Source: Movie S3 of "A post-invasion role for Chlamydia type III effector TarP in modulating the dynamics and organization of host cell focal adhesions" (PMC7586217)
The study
The authors ask how the bacterium Chlamydia trachomatis, and its secreted effector protein TarP, act on host cell focal adhesions, and whether cell movement is affected. LDVBD is the part of TarP that carries the binding motifs for the host proteins focal adhesion kinase and vinculin.

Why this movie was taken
It belongs to the cell motility assay on transfected cells. Mouse embryonic fibroblasts (MEFs) were electroporated, probably with the empty mTurquoise2 vector (control), seeded in a live-imaging chamber and filmed from 22 h later. The 61 frames fit the transfection series, one frame per 10 min for 10 h; that this is the control and not the LDVBD movie is not certain. Single panel, grey transmitted light (DIC); no fluorescence is used for tracking. Coloured dots and lines (blue, green) are manual tracks of individual cells, following the nucleus. No clock or scale bar is printed; the methods give a calibration of about 0.8 µm per pixel.

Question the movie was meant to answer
How, and how far, do the tracked cells move over the imaging period?

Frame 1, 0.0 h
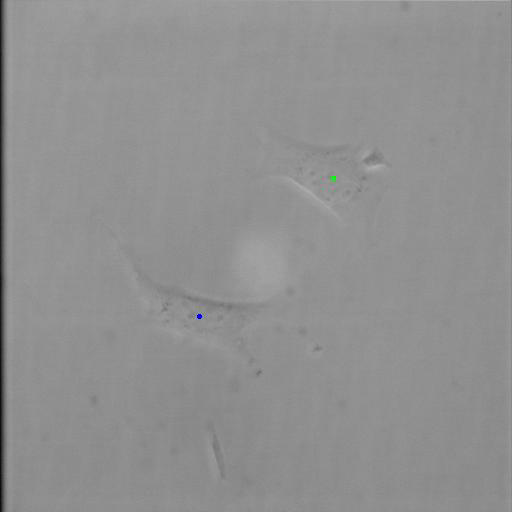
Two mouse embryonic fibroblasts are attached and spread on the chamber floor, with open substrate around them, so each can crawl largely as an individual. A fibroblast moves by polymerising actin to push out a thin lamella and anchoring it through integrin-based focal adhesions, where vinculin links integrin-bound talin to actin and focal adhesion kinase helps drive adhesion turnover. Myosin II then pulls the body and nucleus forward while rear adhesions release. Speed therefore depends on adhesions both gripping and letting go. TarP's LDVBD binds both focal adhesion kinase and vinculin, so the assay asks whether it alters that cycle. This is probably the vector-only control, which would supply baseline motility.

Both cells already look well anchored about 22 h after seeding. One is elongated, with a long tapering process and a smooth concave edge. The other is broader and more polygonal, with a thick, straight, high-contrast border. Such edges between anchored corners typically mean contractile actin bundles under tension, although DIC shows neither actin nor adhesions. Granular cytoplasm surrounds each marked nucleus, and neither cell is rounded for division or blebbing. Front and rear cannot yet be assigned: the elongated cell's process could be a trailing tail or an exploratory extension.

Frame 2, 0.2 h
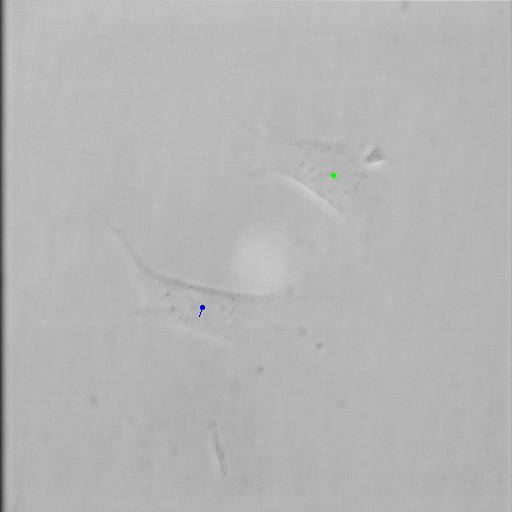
The elongated fibroblast begins to shift its body sideways, toward the polygonal cell, rather than along its long axis. Its nucleus and the smooth concave edge move together, and the edge flattens, so this is more than imprecise clicking on the nucleus. Attached debris moves slightly the same way, so part of the step is probably stage drift, but the cell moves clearly farther. An edge that straightens as it advances could reflect actin protrusion filling the concavity or rising tension along a contractile bundle; one 10 min step cannot separate these.

The polygonal cell's nucleus shifts only about as much as the debris, so it has essentially not migrated. So does the dense body at its corner, which need not be part of the cell. Its thin extensions on the opposite side reach farther out, however, suggesting that it is exploring the substrate while its existing adhesions hold. Changed brightness and focus may exaggerate those faint tips. Neither cell has visibly released a rear, so persistent polarity is not established.

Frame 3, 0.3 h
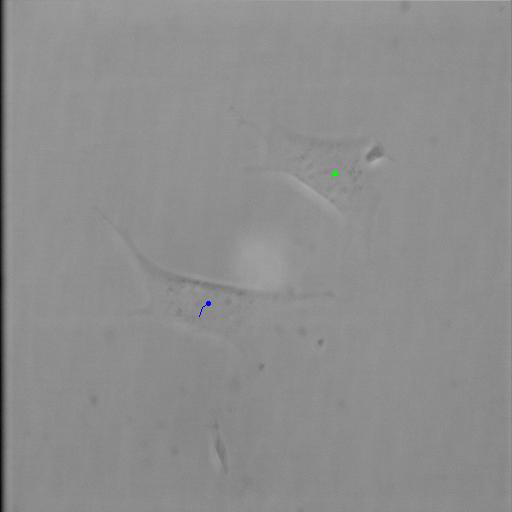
The elongated fibroblast is turning its movement toward its long axis. Once the small shift shared with nearby debris is allowed for, most of its nuclear step points away from the long tapering process, so the sideways move noted earlier did not continue at the same strength. At the opposite end, a thin extension in line with the smooth edge now shows clearly well beyond its former visible limit, though the focus change may have revealed part of it. This fits actin-driven protrusion and new adhesion at a prospective front, with the nucleus pulled after it. The tapering process has kept its tip in place, which favours a trailing tail whose adhesions have not yet let go, but the polarity is still provisional.

The polygonal cell's nucleus again moves little more than the debris. Its faint processes on the side away from the dense body reach slightly farther, probably still probing, while its tensed edge holds its shape: protrusion without net translocation.

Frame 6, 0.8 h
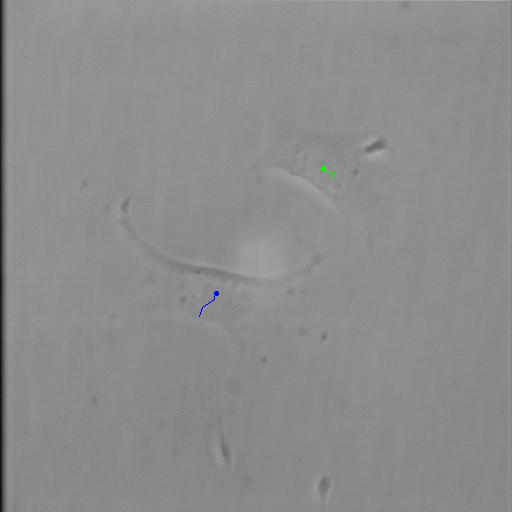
The elongated fibroblast now releases its rear. After holding at 0.5 h, the tip of its tapering process snaps inward by 0.7 h, gathers into a thick knob and then barely shortens further. This supports the trailing-tail reading: myosin tension probably built until the tip adhesions let go, and the slack tail recoiled until other adhesions caught it. At the opposite end, the straight extension fades while a new arm curves toward the polygonal cell and is distinct by 0.8 h. The front is therefore being re-steered, and the earlier straight extension was not a stable leading edge. Once the drift seen in the debris is removed, the nucleus advances only modestly toward this end.

The polygonal cell has begun to translocate: its nucleus moves away from the dense body at its corner, mostly after 0.5 h. That body moves only with the debris, so it is fixed to the substrate and is more likely an attached fragment or particle beside the cell than a stretched rear. The cell's far-side processes have become shorter or invisible, so probing there was probably transient, although changing focus may hide thin tips.

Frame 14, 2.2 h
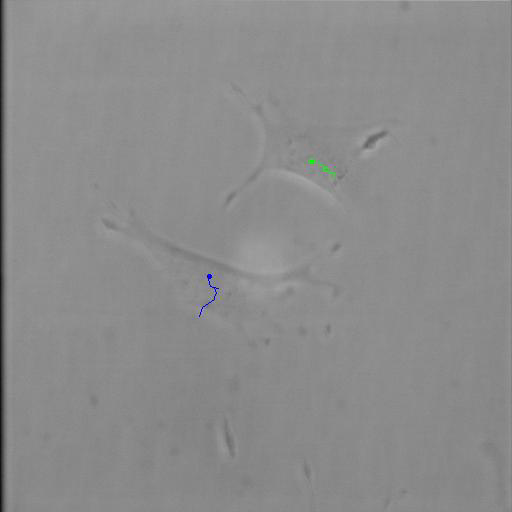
The elongated fibroblast reverses its nuclear movement, so its former tail no longer looks like a fixed rear. That end, which had recoiled, forks by 1.3 h, then spreads outward and straightens, which fits renewed actin protrusion and adhesion. The opposite end splits into two arms. One reaches a thin process of the polygonal cell at about 1.3 h, then thins, leaving a small knob still stuck near its tip; the other extends until about 2.0 h and then also thins. After 1.3 h the nucleus backs away from these arms, beyond the drift seen in debris. Contact may have triggered this, as in contact inhibition of locomotion in other fibroblasts, but competition between fronts would look similar.

The polygonal cell polarises more steadily. Two arms grow ahead of its nucleus, mostly after 1.3 h, with a concave edge between them, probably tensed between new adhesions. Its nucleus follows, fastest between 1.7 and 2.0 h. Behind it, the cell's margin still reaches past the dense body, by 2.2 h as a thin thread, so the rear has not yet let go.

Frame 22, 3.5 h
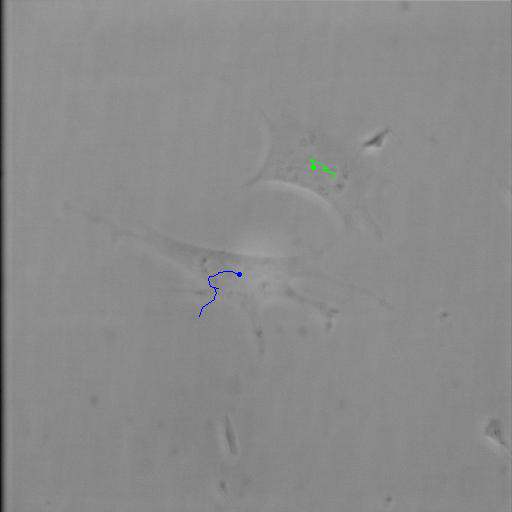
The elongated fibroblast turns again: its nucleus runs steadily back along the long axis, toward the end it had been leaving, while debris stays almost fixed. It does so with several ends still competing. The former tail extends into a thinner, longer process, and by 3.5 h distinct arms reach out ahead and to the side, with a concave, probably tensed, edge between two of them. Its border facing the polygonal cell also flattens and advances.

The polygonal cell loses its front, so the steady polarisation I described did not last. Its two leading arms shorten, the nucleus stalls and then drops back slightly after 3.0 h, and a new process grows from another side. This process appears to meet an arm of the elongated cell at about 3.3 h, and both fade by 3.5 h. Contact-induced withdrawal is possible, but the polygonal cell's arms began shortening earlier, and the elongated cell's nucleus does not retreat. That weakens contact as the main cause of its earlier reversal.

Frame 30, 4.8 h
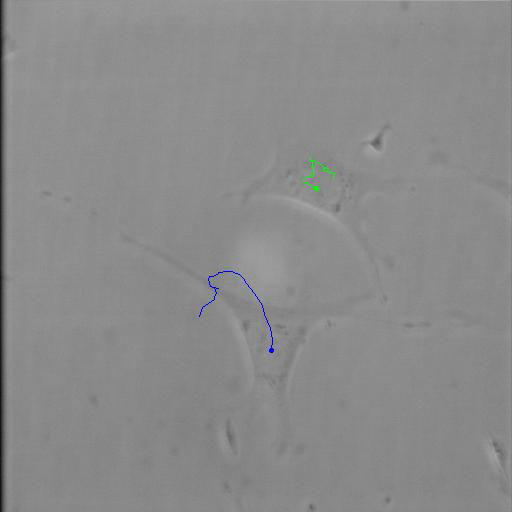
The elongated fibroblast settles the competition among its arms. The arm pointing away from the polygonal cell lengthens from 3.5 h and becomes the new body. From 3.7 h the nucleus turns off the long axis and moves into it, roughly doubling its speed by 4.0 h, in the most directed run so far. Smooth concave edges on both sides suggest contractile bundles strung between adhered arms, with myosin probably drawing the body into the winning one.

The former tail is a rear again: it thins as the body leaves, and its thicker part draws back sharply between 4.7 and 4.8 h. Its outermost stretch, already reduced to beads on a fine thread, stays in place, as when tip adhesions outlast the stretched membrane behind them; whether the thread still joins the body is unclear. The nucleus was already moving, so this retraction did not start the run. The sideways arm persists, but thins.

The polygonal cell drifts modestly toward the elongated cell as its facing arm lengthens and nearly reaches, or touches, a branch of that sideways arm by 4.7 h. An untracked neighbour's process also approaches it, so crowding may soon matter.

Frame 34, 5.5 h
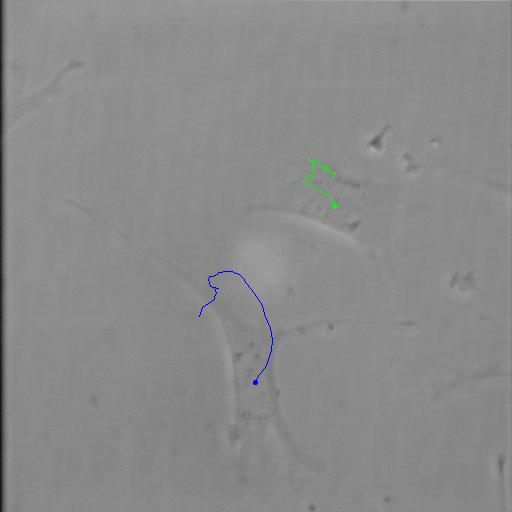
The elongated fibroblast keeps its new polarity. Its nucleus advances at an almost constant pace, curving slightly back toward the former-tail side. The front forks: one arm sweeps outward by 5.2 h, while the opposite edge straightens down to a second foothold. Traction is probably now shared between two anchored corners. Behind the nucleus, the sideways arm thins to a cord whose far end barely moves, so the cell advances before releasing it and draws it out as a tether. The old tail thins too, but a fine thread shows again between body and beads at 5.2 h, and its outer end then slides toward the cell. That end was therefore still connected, and its tip adhesions are probably slipping.

The polygonal cell's nucleus jumps toward the base of its facing arm by 5.0 h, then slows sharply. That arm and the elongated cell's nearby branch both fade between 5.0 and 5.3 h, leaving short remnants, and the polygonal cell's concave edge flattens and advances. Paired withdrawal again fits contact inhibition, but the elongated cell was already leaving, so simple loss of a side arm is equally plausible. Other neighbours' processes also enter the area.

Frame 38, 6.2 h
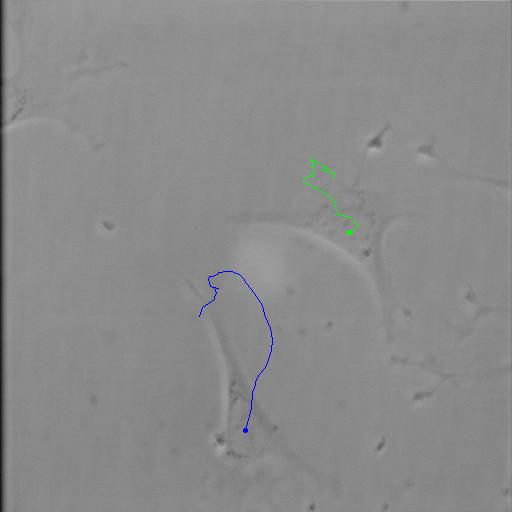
The elongated fibroblast carries out most of its delayed rear release. Its nucleus slows until 5.8 h, then advances several times faster along the same run. The sideways tether thins and breaks into pieces by 5.7 h, and its last stretch disappears between 5.8 and 6.0 h, as the nucleus speeds up. The old tail's outer end keeps sliding toward the cell and gathers into one compact knob by 6.0 h; between 6.0 and 6.2 h the thread to it parts, leaving the knob on the substrate and a shorter tail still tapering from the body. These adhesions were probably braking the cell, although stronger forward traction could both speed it up and snap the tethers. Two footholds and a faint lamella lie ahead.

The polygonal cell pushes out a new arm, rapidly by 5.7 h and more slowly afterward, toward an approaching neighbour process. Its nucleus follows, then veers sideways by 6.2 h. Smooth concave edges on both sides of the arm suggest tension between new anchors. Protrusion thus resumes soon after its earlier facing arm was lost, so any contact inhibition was brief.

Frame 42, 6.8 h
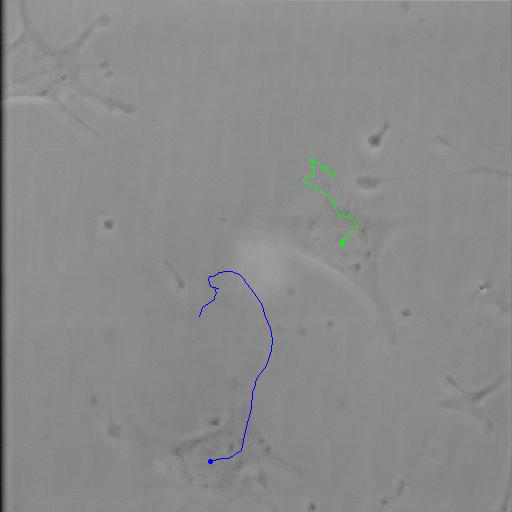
The elongated fibroblast loses its last tail anchor while turning almost at right angles toward its former-tail side. The shortened tail, still joined to the body, thins to a taut thread by 6.5 h and persists at 6.7 h; by 6.8 h only a short stub remains on the substrate, thickened at the end that had faced the cell. That fits a tensed thread snapping and the stub recoiling to adhesions that outlasted it. The nucleus turns after 6.3 h and slows, before this break, so release did not cause the turn. New side arms grow on the side it turns toward, while the opposite foothold shortens or fades: probably one anchored corner winning traction from the other.

The polygonal cell moves slowly toward its concave edge, which advances and flattens while the arm's tip holds. This fits a lamella filling the bay between anchors. A neighbour's process arrives behind it by 6.5 h, but the nucleus was already moving this way.

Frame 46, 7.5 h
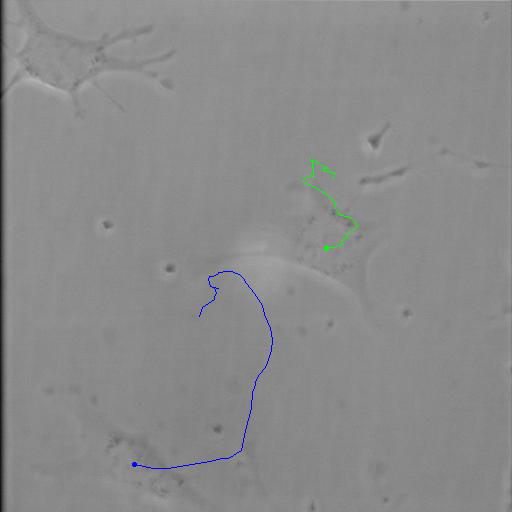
The elongated fibroblast commits to its new direction, leaving little doubt that the side it turned toward is now the front. A long arm curves out ahead by 7.0 h, bordered by a smooth, probably tensed edge. The processes behind the nucleus fade between 7.0 and 7.2 h, just as the nucleus makes its largest step so far; it then continues more slowly. Rear release probably removed a brake, with traction from the new arm drawing the body forward. The abandoned tail stub compacts near its far end by 7.0 h, supporting recoil onto surviving adhesions.

The polygonal cell creeps sideways as its concave edge extends toward the area the elongated cell vacated, clearest from 7.3 h. Its former arm shortens, so that front is probably losing traction. Behind it, the neighbour's process is drawn out into a fine thread between thicker swellings, still faintly continuous at 7.3 h. Its end does not advance after the polygonal cell, so the neighbour is not following; this looks like a stretched process held by its tip adhesions.

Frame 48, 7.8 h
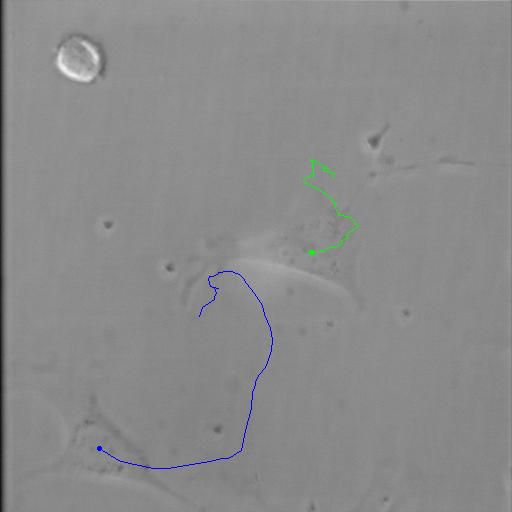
An untracked neighbour rounds up abruptly: it is still spread at 7.7 h, with several thin, knob-tipped arms, but is a compact, bright sphere by 7.8 h. Its flat adhesions and arms must have been largely lost within about 10 min while cortical tension rose. Mitotic entry is the likeliest cause, but without visible chromosomes or division, detachment or death remains possible.

The elongated fibroblast accelerates and curves away from its recent straight path. Its body narrows between concave edges, with processes ahead and to the side and a tapered tail trailing behind, consistent with contractile pulling between anchors.

The polygonal cell's nucleus barely moves until 7.7 h, then steps sideways as its leading arm curves farther outward and its old arm, now the rear corner, shortens, suggesting coupled front traction and rear release. The end of the other neighbour's process behind it breaks into small pieces and thins along its thread, so its tip adhesions are probably giving way.

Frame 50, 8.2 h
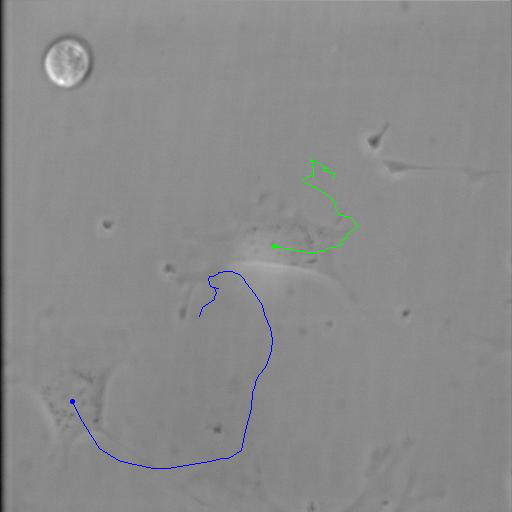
The elongated fibroblast withdraws its latest tail and completes another turn, heading back along the side it once left. Its nucleus takes a large step by 8.0 h, then about half that distance by 8.2 h. The tapered tail has gone by 8.0 h, leaving at most faint traces, so release again coincides with the fast step. The body then shortens and broadens between concave edges, probably re-anchoring on several corners.

The polygonal cell does the reverse: its nucleus moves slowly at first, then more than twice as far by 8.2 h, toward its front. The granular cytoplasm empties from the side behind it and the rear corner thins. At the front, the curved arm stops extending and its tip gathers into a knob, while a lamella takes over beside it. The body is probably being pulled onto existing front adhesions.

The rounded neighbour becomes a smoother sphere and shifts slightly while debris stays still, so it is weakly attached. It shows no furrow, so mitosis remains likely but unproven. The other neighbour's process gathers into a thick triangular end, either a re-spreading tip or a fragment compacting on its adhesions.

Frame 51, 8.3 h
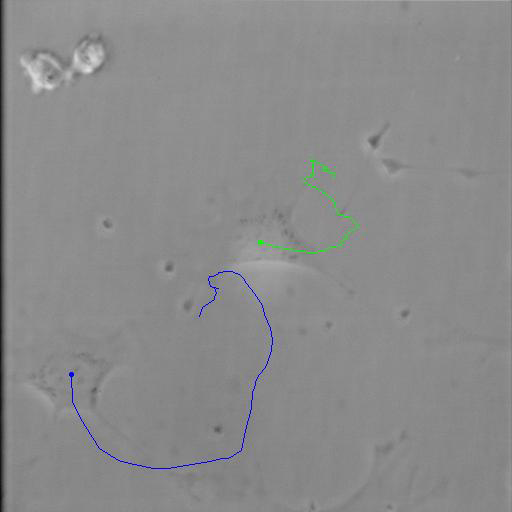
The rounded neighbour divides, which settles the doubt in my earlier notes: it was mitotic, not dying or detaching. Within one 10 min step, and about 30 min after it rounded, the single sphere becomes two bodies joined by a narrow neck, so anaphase and most furrowing fell between frames. An actomyosin ring probably pinched the neck. The daughters' lumpy outlines, strongest in the outer one, fit the cortical blebbing common in late cytokinesis; re-spreading is also possible. Final separation is not established.

The elongated fibroblast speeds up again along its new heading. Its front broadens while its rear corners draw in, leaving a thin trailing thread, so protrusion and rear release remain coupled.

The polygonal cell's nucleus advances more slowly, but its rear side empties and becomes a concave edge, with a thin tail still anchored. The knob at the tip of its curved front arm compacts, apparently cut off from the body, so that arm has lost to the neighbouring lamella. The other neighbour's process now has two swellings along a thread, favouring a compacting remnant over re-spreading.

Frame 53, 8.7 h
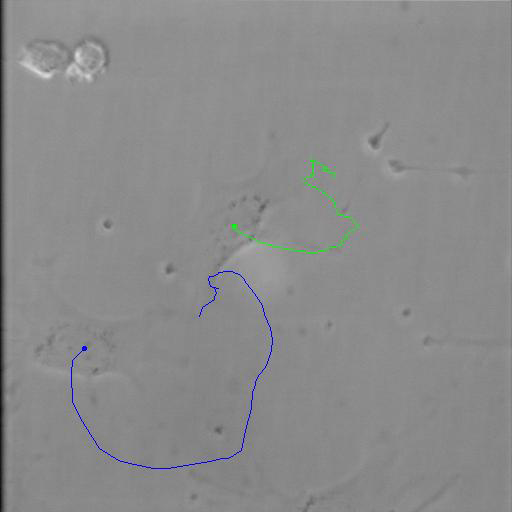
The polygonal fibroblast finishes pulling itself off its old rear. Its thin tail disappears by 8.5 h, in the same interval as a long nuclear step, and the nucleus then nearly stops by 8.7 h. The curved rear border shortens and tilts as the body stretches between a pointed end and an upper arm. Release probably let myosin-driven contraction carry the body forward, and the newly strung anchors now balance each other.

The elongated fibroblast slows to about half its previous pace, then veers toward the polygonal cell. Its rear corners and trailing thread withdraw, leaving a flatter rear edge, while a faint lamella broadens ahead and an arm reaches to the side. The rear is catching up as the front re-steers.

The daughter cells press together by 8.5 h, and the earlier lumps smooth out, which supports transient blebbing. The outer daughter then elongates and tapers, probably starting to re-spread, while the inner stays round with fresh blebs at its base. Abscission remains unresolved.

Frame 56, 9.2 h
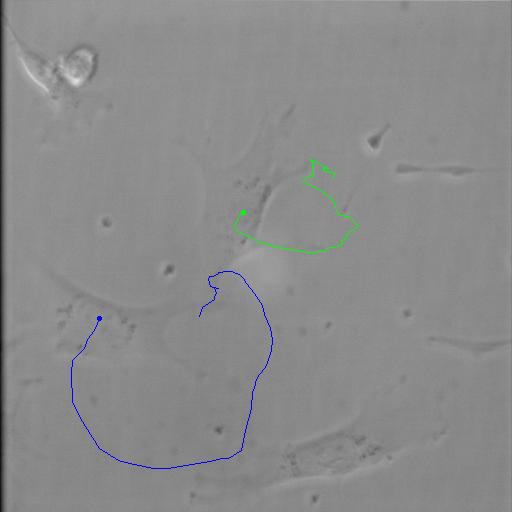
The polygonal fibroblast turns its polarity around: its nucleus, stalled at 8.7 h, creeps away from the pointed end in small, regular steps. Two upper arms show first by 8.8 h, and one then extends well beyond its earlier limit as the pointed end draws in slightly. Concave borders between these anchors suggest that traction at the new arms now exceeds grip at the old end.

The elongated fibroblast advances steadily, about twice as fast, on the course it took at 8.7 h. Its rear edge follows, while a broad concave front forms between two arms, one reaching toward the polygonal cell. Contact is not clear.

The daughters re-spread unequally. The outer flattens and sends out a long process, and a lamella spreads from the junction side, probably its own. The inner loses its blebs but stays round; abscission is still unresolved.

An untracked neighbour crawls in, faster than either tracked cell. Its short rear spur disappears by 9.2 h, leaving a spot on the substrate, consistent with adhesion release.

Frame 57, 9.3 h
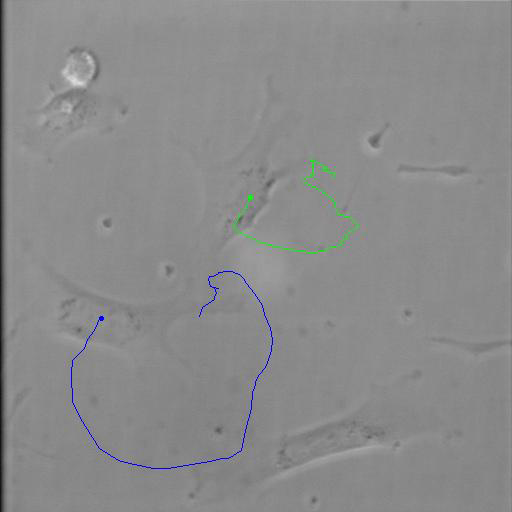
The outer daughter swings around its still-round sister, abandoning the long process it had extended by 9.2 h. Within 10 min that process is gone, and the granular body lies flat on the side where the faint lamella had spread. This supports the lamella being its own. New adhesions there probably won the traction, so the process was not a lasting front. The inner daughter stays round, so re-spreading remains unequal; the two still touch, leaving abscission unresolved.

The polygonal fibroblast accelerates: its nucleus moves about as far in this step as in the previous three together, toward an upper arm that now reaches farther. Its body narrows while the old pointed end stays drawn out as a probable tail, strengthening the reversed polarity.

The elongated fibroblast's nucleus nearly stops, though its rear edge draws in. Its concave front is probably held between opposing arms. The untracked neighbour shifts sideways and narrows above a smooth, probably tensed edge.

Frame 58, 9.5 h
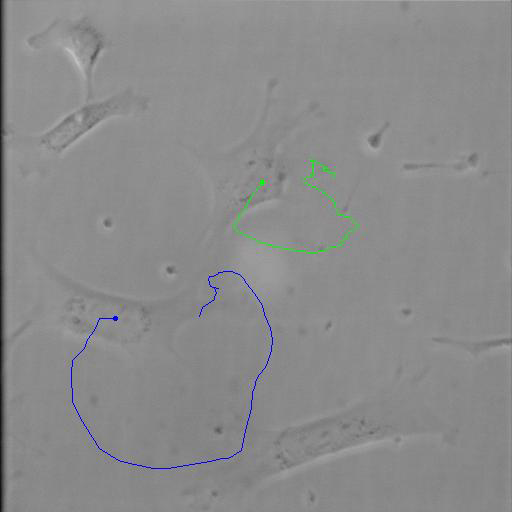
The daughter that was still round re-spreads within a single 10 min step, so the asymmetry between the sisters ends. It flattens, sends an arm away from its sister and stays joined to or touching her by a tapering, straight process. The sister stretches into a spindle with a smooth edge. Both have probably rebuilt focal adhesions and begun pulling in different directions. The process could be a trailing tail or contain the cytokinetic bridge, so abscission remains unresolved. Because a round daughter can flatten this quickly, my identification of which one swung around at 9.3 h is less secure.

The polygonal fibroblast keeps its faster pace toward its upper arms. The two arms stand out more clearly, the body broadens behind them, and its straight side bows into a concave edge, fitting tension between the new front and the old tail.

The elongated fibroblast's nucleus moves again, but sideways along its concave front toward the polygonal cell. This suggests that the arm on that side is winning the traction.

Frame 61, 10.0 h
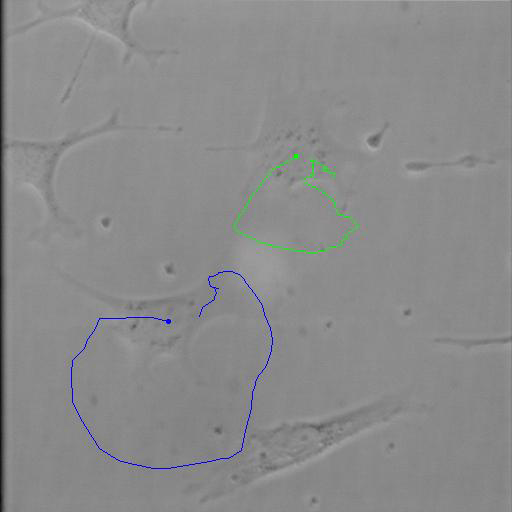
The daughters finally pull apart: their processes still nearly meet at 9.7 h, but a gap separates them by 9.8 h. Abscission is therefore probably complete. One daughter spreads broad and many-armed, its freed tail shortening; the other sends out long arms around a concave, probably tensed edge. Both look like interphase fibroblasts about an hour and a half after dividing.

The elongated fibroblast runs steadily toward the polygonal cell's side, supporting that side as its front. Its short rear spur disappears, while a longer process still trails.

The polygonal fibroblast also keeps advancing, bending toward its second upper arm. Both arms fade into a broad, faint lamella, and its flank draws in, leaving a thin thread, probably a retraction fibre.

Both tracked cells end near where they began: long, looping paths but small net displacement. Repeated competition between fronts, with delayed rear release, probably limits persistence. Whether LDVBD changes this needs the matched movie.

